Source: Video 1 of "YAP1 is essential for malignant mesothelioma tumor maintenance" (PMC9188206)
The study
The authors use doxycycline-inducible constructs in the human malignant pleural mesothelioma line MSTO-211H, which has a Hippo pathway deletion, to lower YAP1 activity, and follow the cells in culture and as xenografts in mice.

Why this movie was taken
It belongs to a pair following MSTO-211H cells that carry an inducible shRNA against YAP1, one movie without doxycycline (shRNA not induced) and one with it (shRNA induced). By file order this should be the one without doxycycline, but no label in the frames confirms the treatment. Single panel: grey transmitted-light image with green overlay from the CellEvent Caspase-3/7 Green reagent, which reports caspase-3/7 activity, a marker of apoptosis. Incucyte ZOOM live imaging, scans every 2 h according to the methods; the printed clock runs from day 0, 0:00 to day 6, 0:00, although the supplement says day 0 to 5. Field 1.70 x 1.27 mm; scale bar 300 µm.

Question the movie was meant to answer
How do cell number, cell shape and the green caspase-3/7 signal behave over several days in this culture?

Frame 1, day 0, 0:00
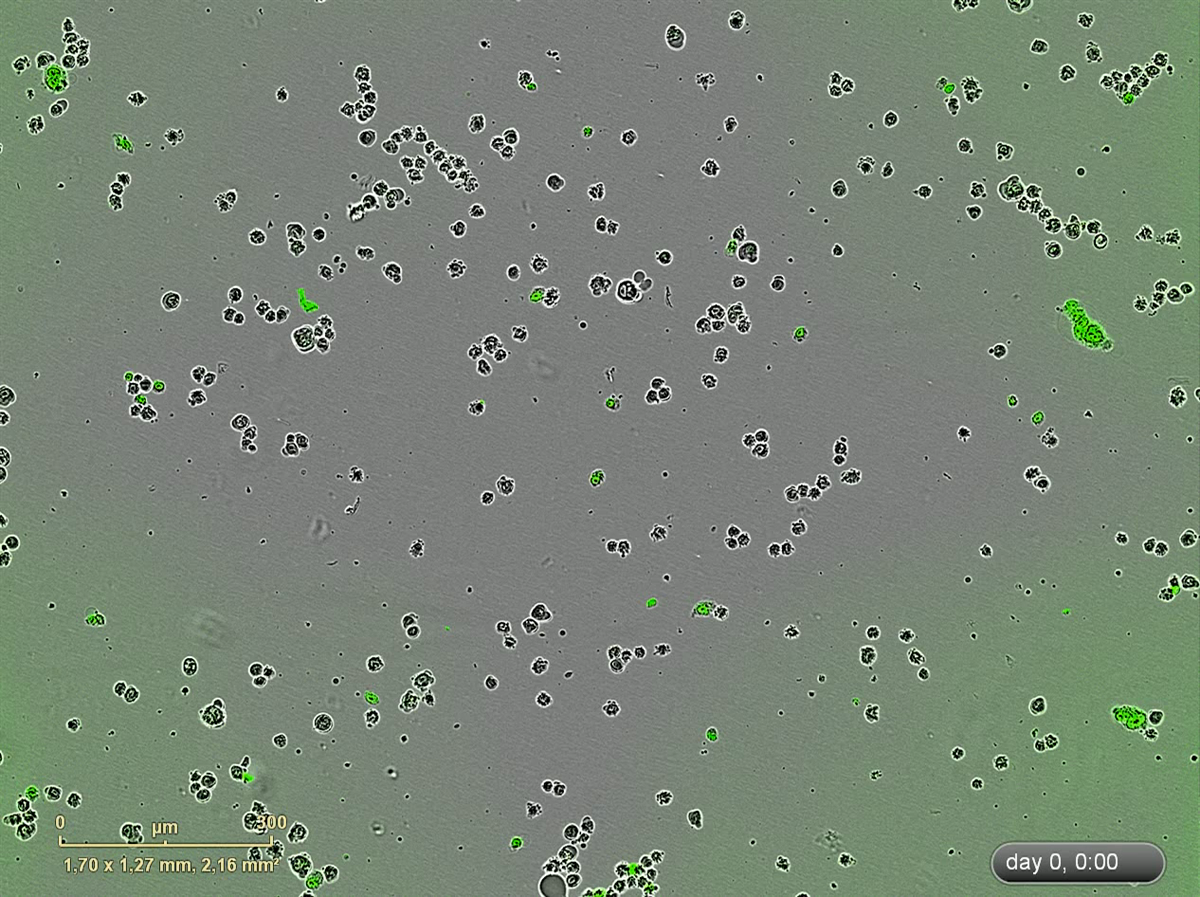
The mesothelioma cells appear freshly seeded and have not yet spread. Nearly all are round, many with knobbly, bleb-like margins, and they sit singly or in small clusters with bare substrate between them. This fits recent detachment, when the cortex is contractile and adhesions have yet to be rebuilt; on its own, the blebbing does not mean apoptosis.

MSTO-211H cells normally attach, flatten, migrate and divide. In healthy cells, Hippo kinases (MST, then LATS) phosphorylate YAP1 and hold it in the cytoplasm. With that pathway disrupted by deletion, YAP1 is expected to enter the nucleus more freely and drive TEAD-dependent genes for growth, survival and adhesion. The inducible shRNA tests this dependence; this is probably the uninduced culture, where YAP1 should persist, though nothing in the frame confirms it.

The CellEvent reagent carries a DEVD peptide that active caspase-3/7 cleaves, freeing a dye that binds DNA and fluoresces. Only a minority of cells are positive, so most show no detectable executioner caspase activity. The positive ones were probably damaged during harvest and plating. The few large, irregular bright bodies may be dead-cell clumps or debris, and the diffuse signal toward the field edges is background, not apoptosis.

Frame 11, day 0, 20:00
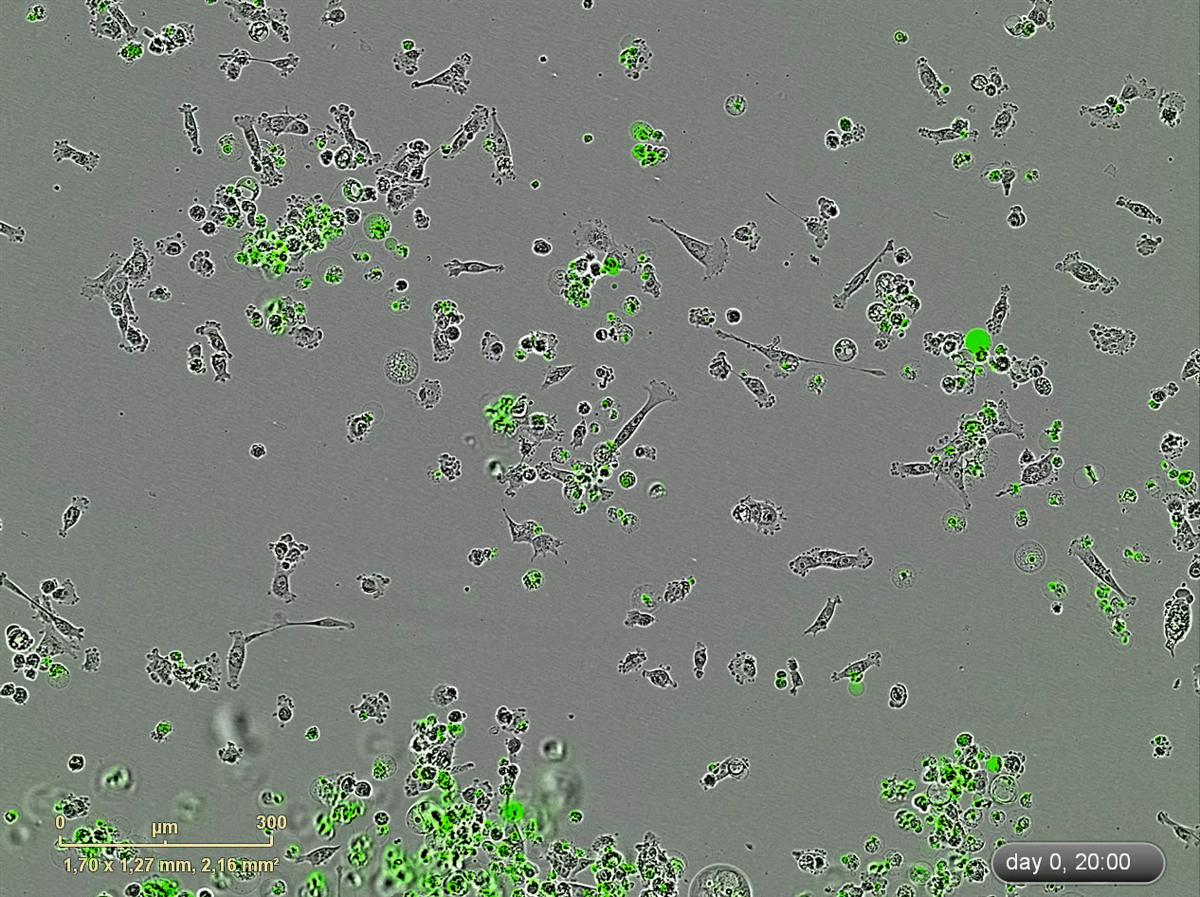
The culture is splitting into cells that adhere and cells that die. A few cells have begun to elongate by about 4 to 6 h, and by 20 h many are spindle-shaped or polygonal with long processes. Integrin adhesions and actin protrusion are probably replacing the contractile, rounded state, although many cells are still round or knobbly.

Death comes early. Area positive for caspase-3/7 rises about fourfold, from roughly 0.4% to 1.6% of the field, within the first 6 h, mainly in clumps of loose round cells, and then stays almost level to 20 h while most spread cells remain negative. Clumps gather by 4 h, too soon for division to explain them, so drift and cell-cell sticking are likelier. Swollen, pale round cells appear in the clumps by 2 to 4 h, when most are still negative, and more of them are positive at 6 to 8 h. That order suggests that volume control often fails before enough dye has been freed to detect. Lack of anchorage may trigger this death (anoikis), but so early a burst also fits injury at harvest and plating.

In other cells, spreading and actin tension favour nuclear YAP; this movie cannot show that. Because clumps shift in and out of the field, growth cannot yet be judged.

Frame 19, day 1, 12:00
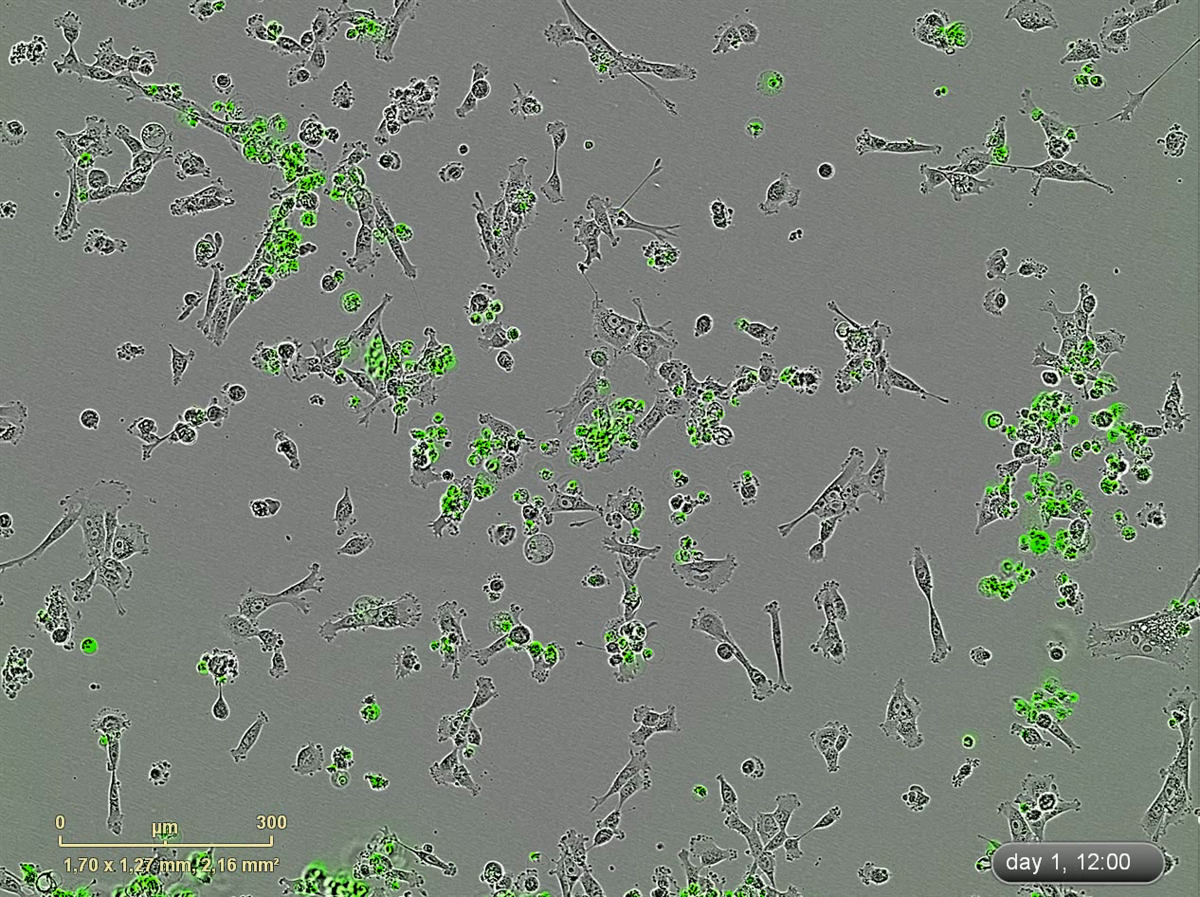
The surviving mesothelioma cells are now building an adherent, motile population. Between 20 and 36 h, more cells flatten into spindles or polygons, and broad cells with visible nuclei join into small groups. Spindle cells change outline and position between scans and extend long processes, as expected of crawling cells remodelling actin and adhesions. MSTO-211H comes from a biphasic mesothelioma, so mixed shapes are not surprising.

Spread cells look more numerous. Division probably contributes, but late attachment and field shifts could too, and no division can be followed securely at this scan interval.

Caspase-3/7 signal stays concentrated in rounded clumps, many now lying on or beside spread cells, while most of those remain negative. Dead cells probably stick to these neighbours; engulfment is possible but unresolved. Because the freed dye stays on DNA, bright clumps may record earlier deaths rather than new ones. No wave of apoptosis crosses the attached cells, which fits continued survival signalling but does not show that YAP1 supplies it.

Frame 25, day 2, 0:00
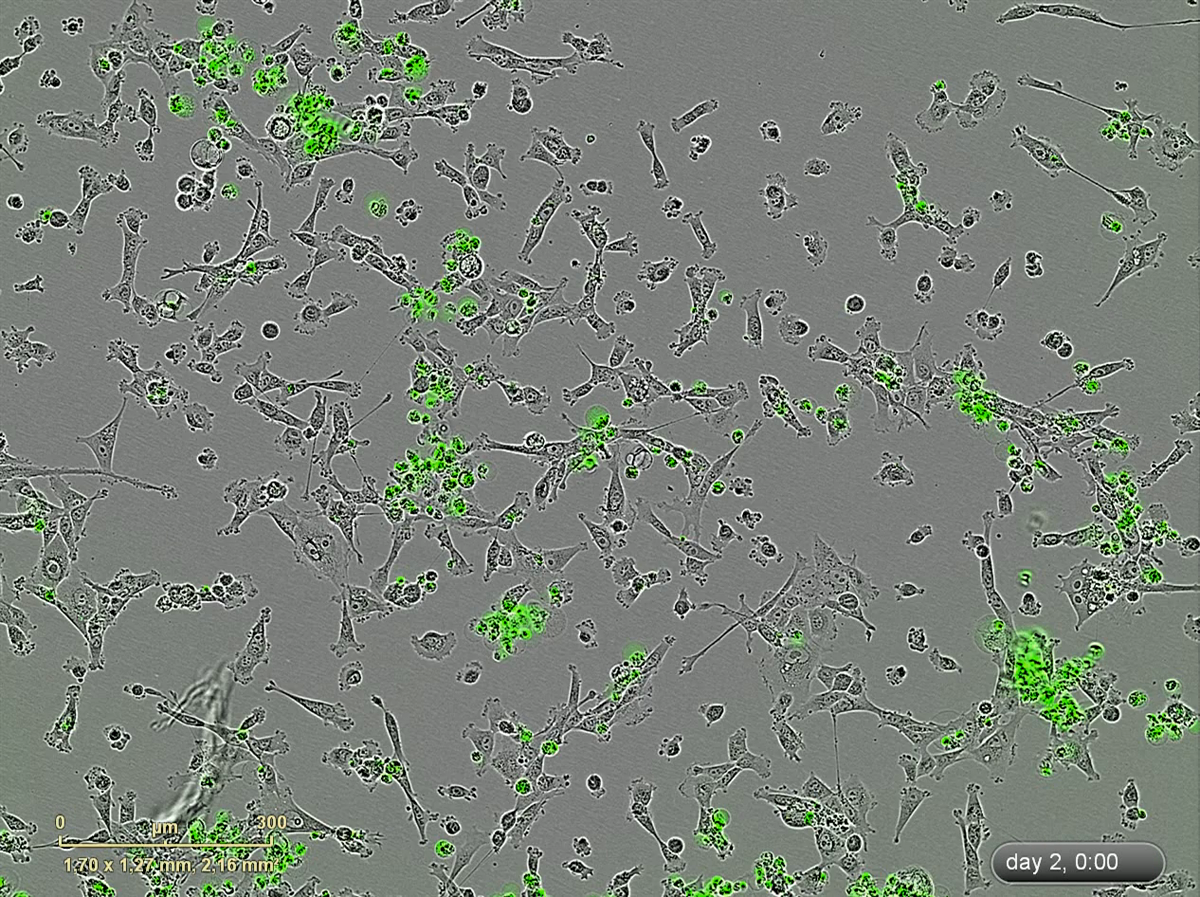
The surviving cells are expanding into a loosely connected adherent population, while dead cells are being gathered into fewer, tighter heaps. Between 36 and 48 h, more flattened cells occupy formerly bare substrate, and spindles and polygons meet through long processes in open chains and small patches. The steady rise, well after most attachment should be complete, makes division a likelier contributor than before, though immigration and late spreading still count.

Toward the right side, loosely scattered caspase-3/7-positive cells draw together over several scans into a compact, partly out-of-focus mound. Crawling cells beneath probably drag sticky corpses along, although drift could also collect them. Denser packing brightens the mound without requiring new caspase activation. Nearby, pale ballooned cells with thin outlines suggest membrane failure, perhaps secondary necrosis.

A broad, heavily vacuolated cell beside the corpses stays attached and largely negative. Fluid uptake, engulfment or stress could explain its vacuoles. Most spread cells remain negative, so death and population growth are proceeding side by side.

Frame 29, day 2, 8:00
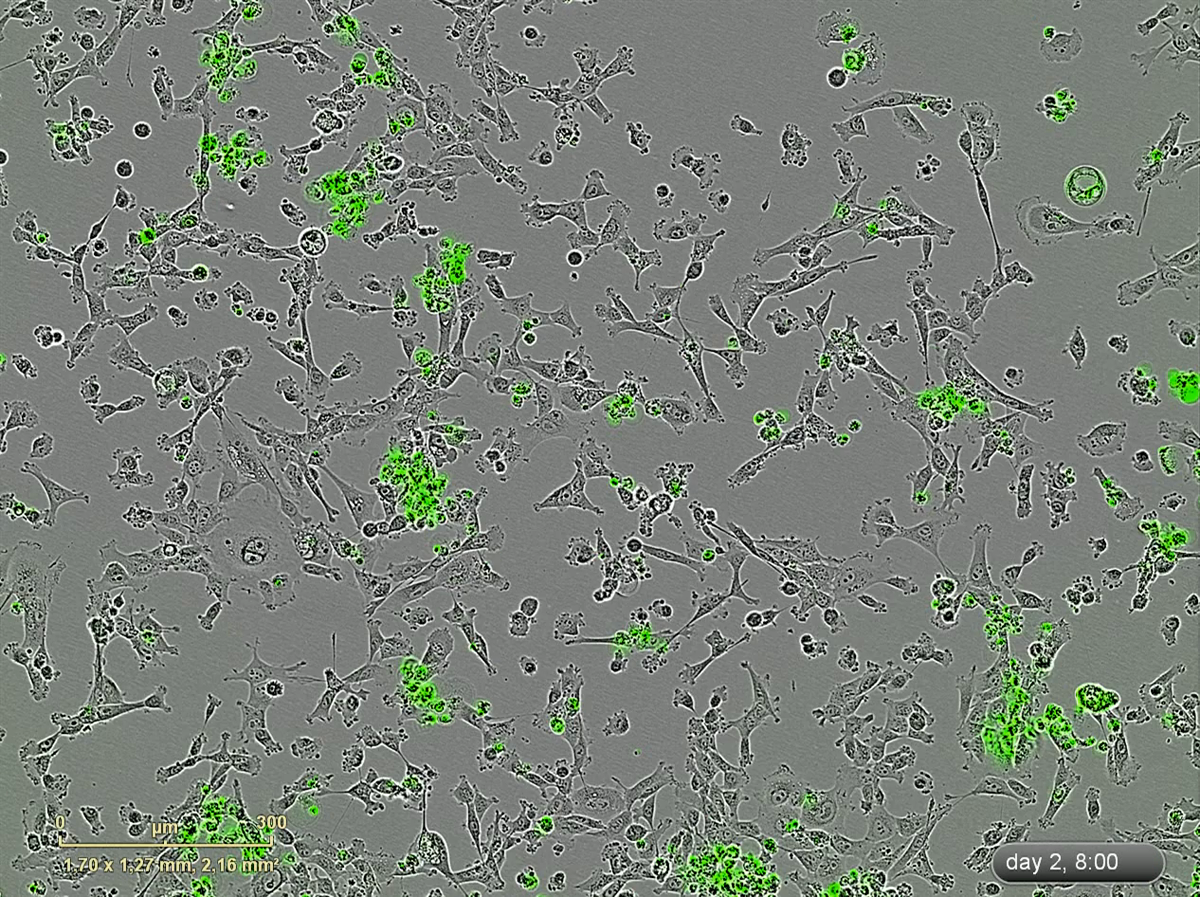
The adherent mesothelioma cells keep gaining ground, while the dead-cell heaps are moved and remodelled rather than multiplied. Over these 8 h, flattened cells fill more of the gaps and link into longer chains, especially through the centre and left. Smooth, round cells, some paired, appear among them; these could be dividing, but detaching or dying cells look similar at 2 h spacing.

The caspase-3/7-positive heaps shift by different amounts and directions, some by roughly 100 µm, so field drift alone cannot explain it; traction from crawling cells beneath is probable. The left-central heap tightens, whereas the large right-hand mound loosens and reshapes, so gathering is not the one-way process I implied earlier.

Round, vacuole-filled cells recur at the centre, mostly negative, and a ballooned positive cell lies at upper right, suggesting that swelling and caspase activation need not coincide. A very broad, flat cell at left, with a prominent nuclear region, may be polyploid. Most spread cells remain negative.

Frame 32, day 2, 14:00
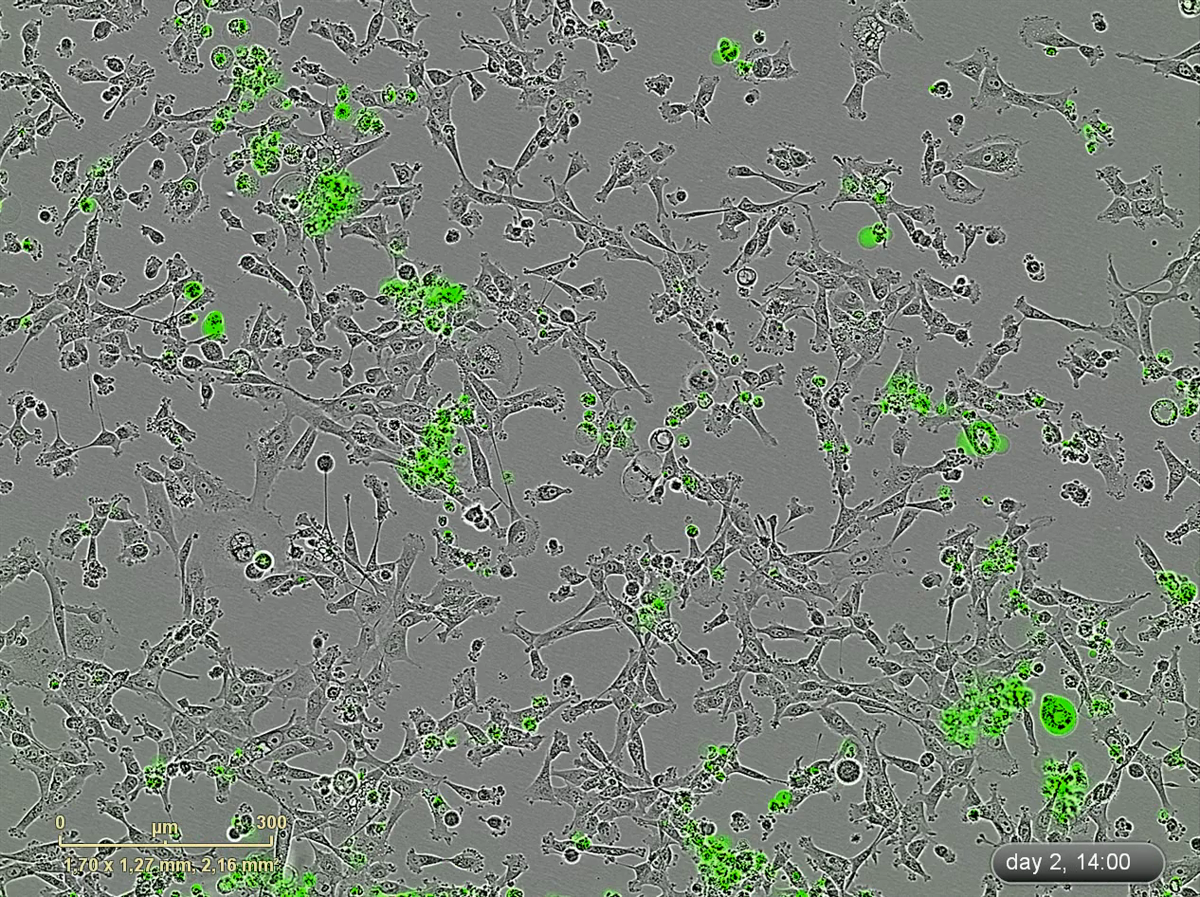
The adherent mesothelioma cells continue to close gaps. Flattened spindles and polygons now form a branching network through the centre and lower half, with one patch thickening beside the large right-hand heap. Growth from division is likely, although I still cannot follow a division from start to finish.

The clearest new event is the detachment of a dying cell. A ballooned cell at upper right, with signal mainly around a large clear vacuole, appears to drift nearly 400 µm down to the heap just below it, while another ballooned cell near the right edge barely moves. That suggests it has lost its anchorage. At 14:00 it looks more compact and is flanked by smooth, rounded positive lobes. Another loose corpse in the same scan carries a similar disc-shaped glow beside its outline, so these lobes are more likely to come from a loose cell swaying between exposures than from membrane rupture and leakage.

Below, the large caspase-3/7-positive mound splits into separate heaps beside a big, round, strongly positive cell. Most spread cells remain negative, so these corpses still do not represent a spreading wave of apoptosis.

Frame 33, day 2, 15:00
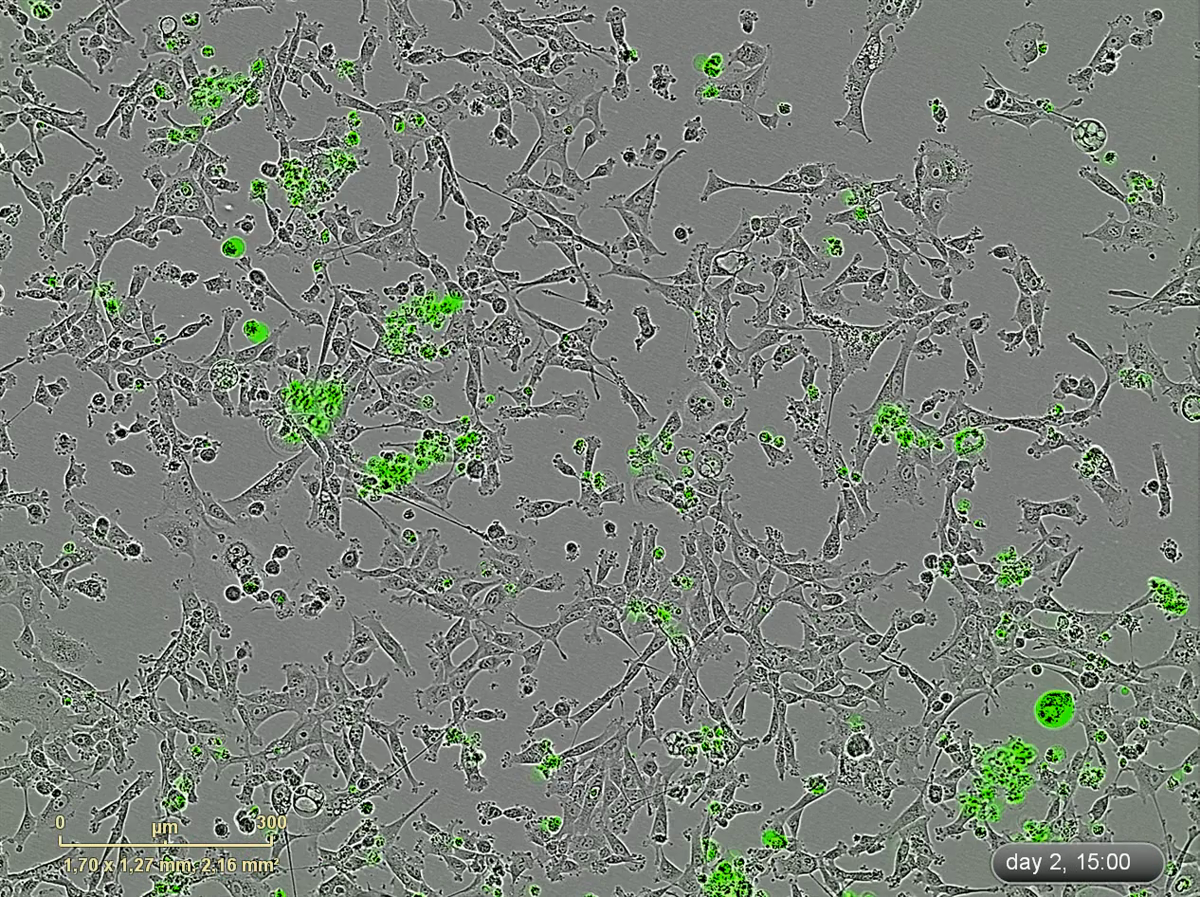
The adherent mesothelioma cells keep knitting together, with a denser patch of flattened polygons in the lower centre and most spread cells still caspase-negative. They rearrange more than I would expect in the one hour shown, which also breaks the 2 h schedule, so rates here are uncertain.

The dead material moves further. A caspase-3/7-positive heap at upper left, with a ballooned cell apparently stuck to it, has probably slid nearly 300 µm downward, while the broad flat cell nearby and the big positive cell at lower right barely move. That is too far for crawling cells to drag it in an hour, so loose corpses are probably also carried by fluid or plate movement; the extra scan may mean the plate was handled. Positive area in the field also falls by about 15%, which fits some loose corpses leaving rather than dead cells recovering.

The ballooned cell at right is again an intact ring around its vacuole without the diffuse lobes. Its membrane has therefore probably not ruptured, and the glow beside it came from movement between the transmitted and fluorescence exposures.

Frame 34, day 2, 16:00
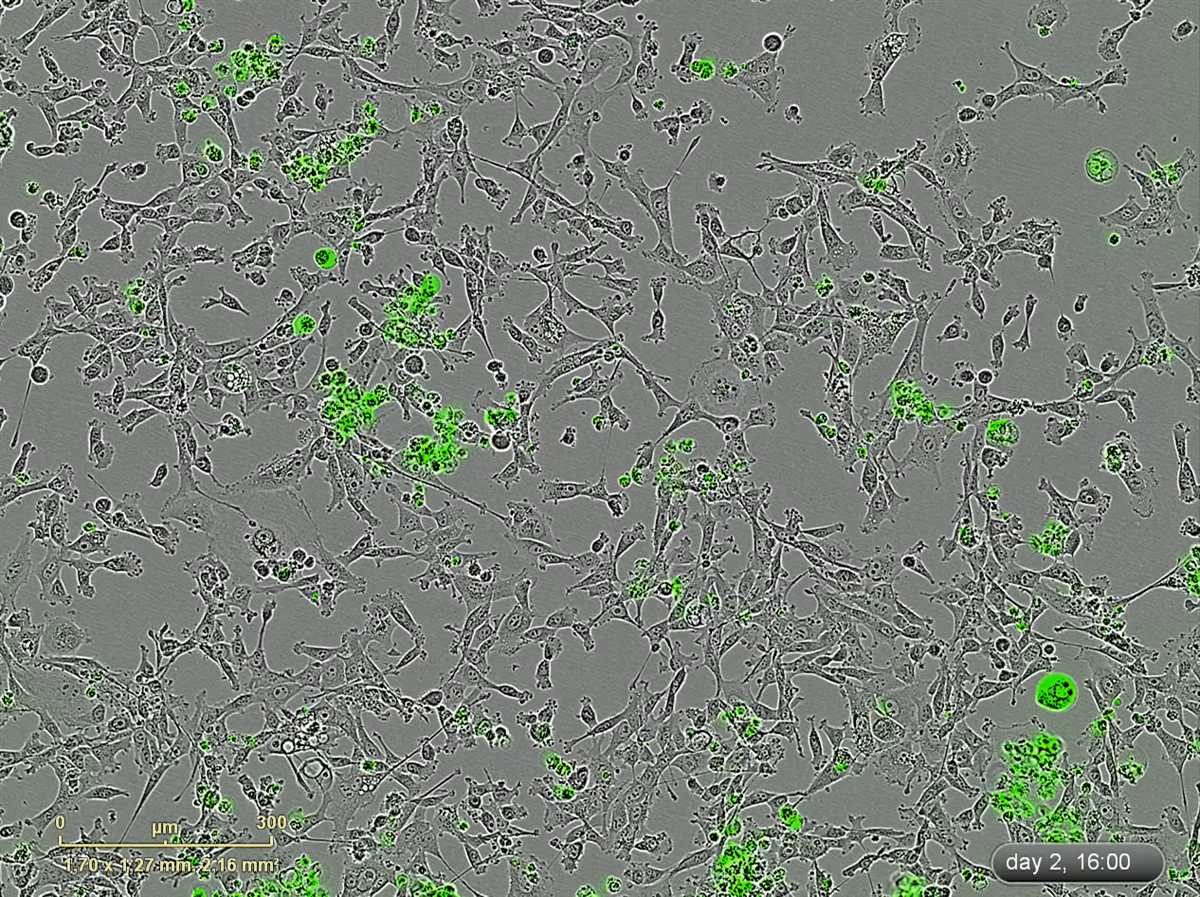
The clearest event is a change of state in a dying cell. A ballooned, caspase-negative cell at upper right now appears to carry reporter signal across its interior, having shifted only about 45 µm. If it is the same cell, swelling preceded detectable DEVD cleavage, perhaps because stress damaged its volume control before executioner caspases had freed enough dye. A drifting neighbour could have taken its place, so the sequence is probable rather than certain.

Passive transport of corpses gains support. Two round, strongly positive cells at upper left have probably moved about 70 and 130 µm, while the vacuolated attached cell near them moves only about 15 µm. The big positive cell at lower right stays round and bright.

In the lower right, a rounded, dark cell has apparently flattened to reveal its nucleus, suggesting re-adhesion, though overlap could mislead. Around it the spread cells pack more closely and remain mostly negative, so death is still confined to scattered cells and heaps.

